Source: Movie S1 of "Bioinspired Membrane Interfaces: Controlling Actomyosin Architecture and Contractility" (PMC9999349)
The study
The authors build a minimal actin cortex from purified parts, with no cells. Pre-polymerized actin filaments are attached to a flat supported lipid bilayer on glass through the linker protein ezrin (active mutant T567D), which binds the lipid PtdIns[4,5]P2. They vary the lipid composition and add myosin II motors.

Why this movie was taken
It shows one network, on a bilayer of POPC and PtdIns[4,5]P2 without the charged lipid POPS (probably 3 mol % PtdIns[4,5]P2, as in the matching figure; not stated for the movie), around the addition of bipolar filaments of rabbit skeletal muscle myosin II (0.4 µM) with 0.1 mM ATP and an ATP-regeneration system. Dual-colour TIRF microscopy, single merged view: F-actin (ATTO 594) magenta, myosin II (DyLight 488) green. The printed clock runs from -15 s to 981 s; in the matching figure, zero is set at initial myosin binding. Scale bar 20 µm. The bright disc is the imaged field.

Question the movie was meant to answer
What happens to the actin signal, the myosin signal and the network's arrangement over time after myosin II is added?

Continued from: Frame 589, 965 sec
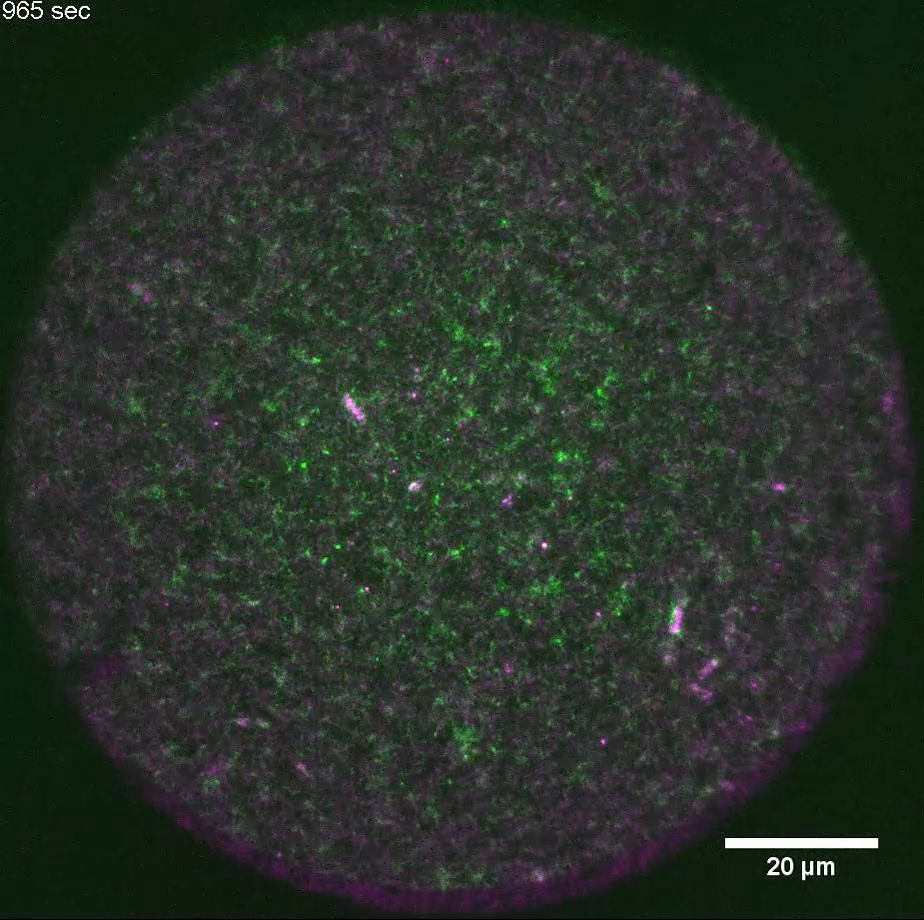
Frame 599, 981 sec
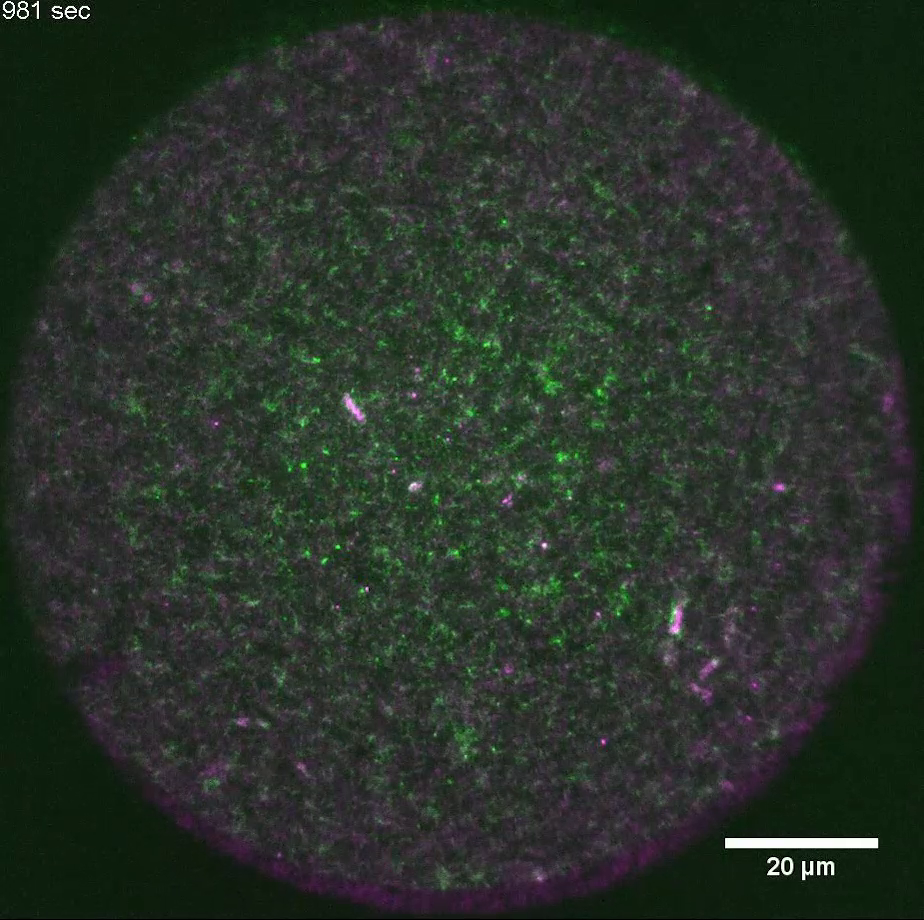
The actomyosin network does not visibly reorganise in these last 16 seconds. The myosin II groups right of centre and above the lower right bundle stay in place, as do the rod-like bundles, the compact actin spots and the gaps between strands. Small specks only flicker in brightness, so motor exchange cannot be separated from noise over so short a time. The local turnover described earlier can be abrupt at single sites, but it changes the overall pattern only over minutes.

The movie therefore ends with motors bound throughout a dimmer, coarser but still disordered mesh. The stable groups probably contain bipolar filaments whose opposing heads hold neighbouring actin filaments under balanced load, acting more as crosslinkers than as transporters. Whether they still generate force cannot be read from their positions. Showing that ezrin anchorage is what limits contraction would need comparison with bilayers that hold the actin more loosely or more tightly.

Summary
This is a minimal cell cortex: ezrin T567D ties actin filaments to PtdIns[4,5]P2 in a fluid bilayer, and bipolar myosin II bridges the filaments and can slide them using ATP. At -15 s, actin is a dense, disordered mesh almost free of myosin. Motors bind within about 25 s, peaking at 9-13 s as streaks along actin, then fall by roughly a third by 65-80 s. They recover steadily to about the early peak by 330 s and stay level to 981 s. Loose groups a few micrometres wide form meanwhile; some persist for minutes, others appear or vanish within seconds, so retention probably depends on local actin geometry. Actin dims throughout, and the mesh becomes coarser and patchier. Short rod-like bundles and compact spots stand out increasingly without moving. There are no asters, large clearings or flows; neighbouring regions shift relative to one another by well under a micrometre. Opposing pulls, weak connectivity, membrane drag or brief motor binding at 0.1 mM ATP probably keep forces local, with many motors acting partly as crosslinkers.

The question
After myosin II addition, the actin signal falls, by about 70% at the centre and 50% near the rim. The myosin signal peaks within seconds, drops, recovers by about 330 s and then levels off. The network remodels slowly and locally without contracting into asters. The movie answers this partly. Frames at 13, 67 and 326 s show the myosin peak, dip and recovery; 581, 838 and 981 s show the plateau, continuing actin loss and fixed bundles. By eye, myosin seems to accumulate much longer, but only because actin fades around it. Actin initially fades fastest at the centre, which points to substantial photobleaching; filament loss and true rearrangement cannot be separated from it, and there is no motor-free control. Two companion movies of other networks show that this stillness is not inevitable: actin there gathers into myosin-rich foci within one to two minutes. This movie's single lipid composition cannot show whether ezrin anchorage makes the difference.

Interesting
1. Rod-like bundles, about 4 µm long, outlast the mesh. The two brightest are already visible at -15 s and stay at the display ceiling, so fading haze unmasks them. Yet two fainter rods lose only about 10-20% after 365 s while the mesh around them loses nearly half. Dense bundles may bleach more slowly, gain actin, or survive while mesh filaments are lost. Unclipped images and a motor-free control would decide.

2. Myosin keeps increasing on compact actin structures after its overall level has stopped rising. The rods reach more than twice the myosin signal of the surrounding mesh, and a compact spot near the centre gains until about 700 s. Dense actin may offer more binding sites or hold motors longer. Myosin on the lower right rod is strongest toward its ends, which could reflect filament polarity, but confidence in that is low; barbed-end labelling with capping protein would test it.

3. Myosin overshoots, then recovers. A concentrated bolus that mixes away could cause the early peak, with slower delivery or growth of bipolar filaments behind the recovery. Alternatively, early motors might open binding sites. The time course is moderately certain, its cause is not. Preformed filaments of fixed length delivered by controlled flow, followed by two-colour myosin addition, would separate these explanations.

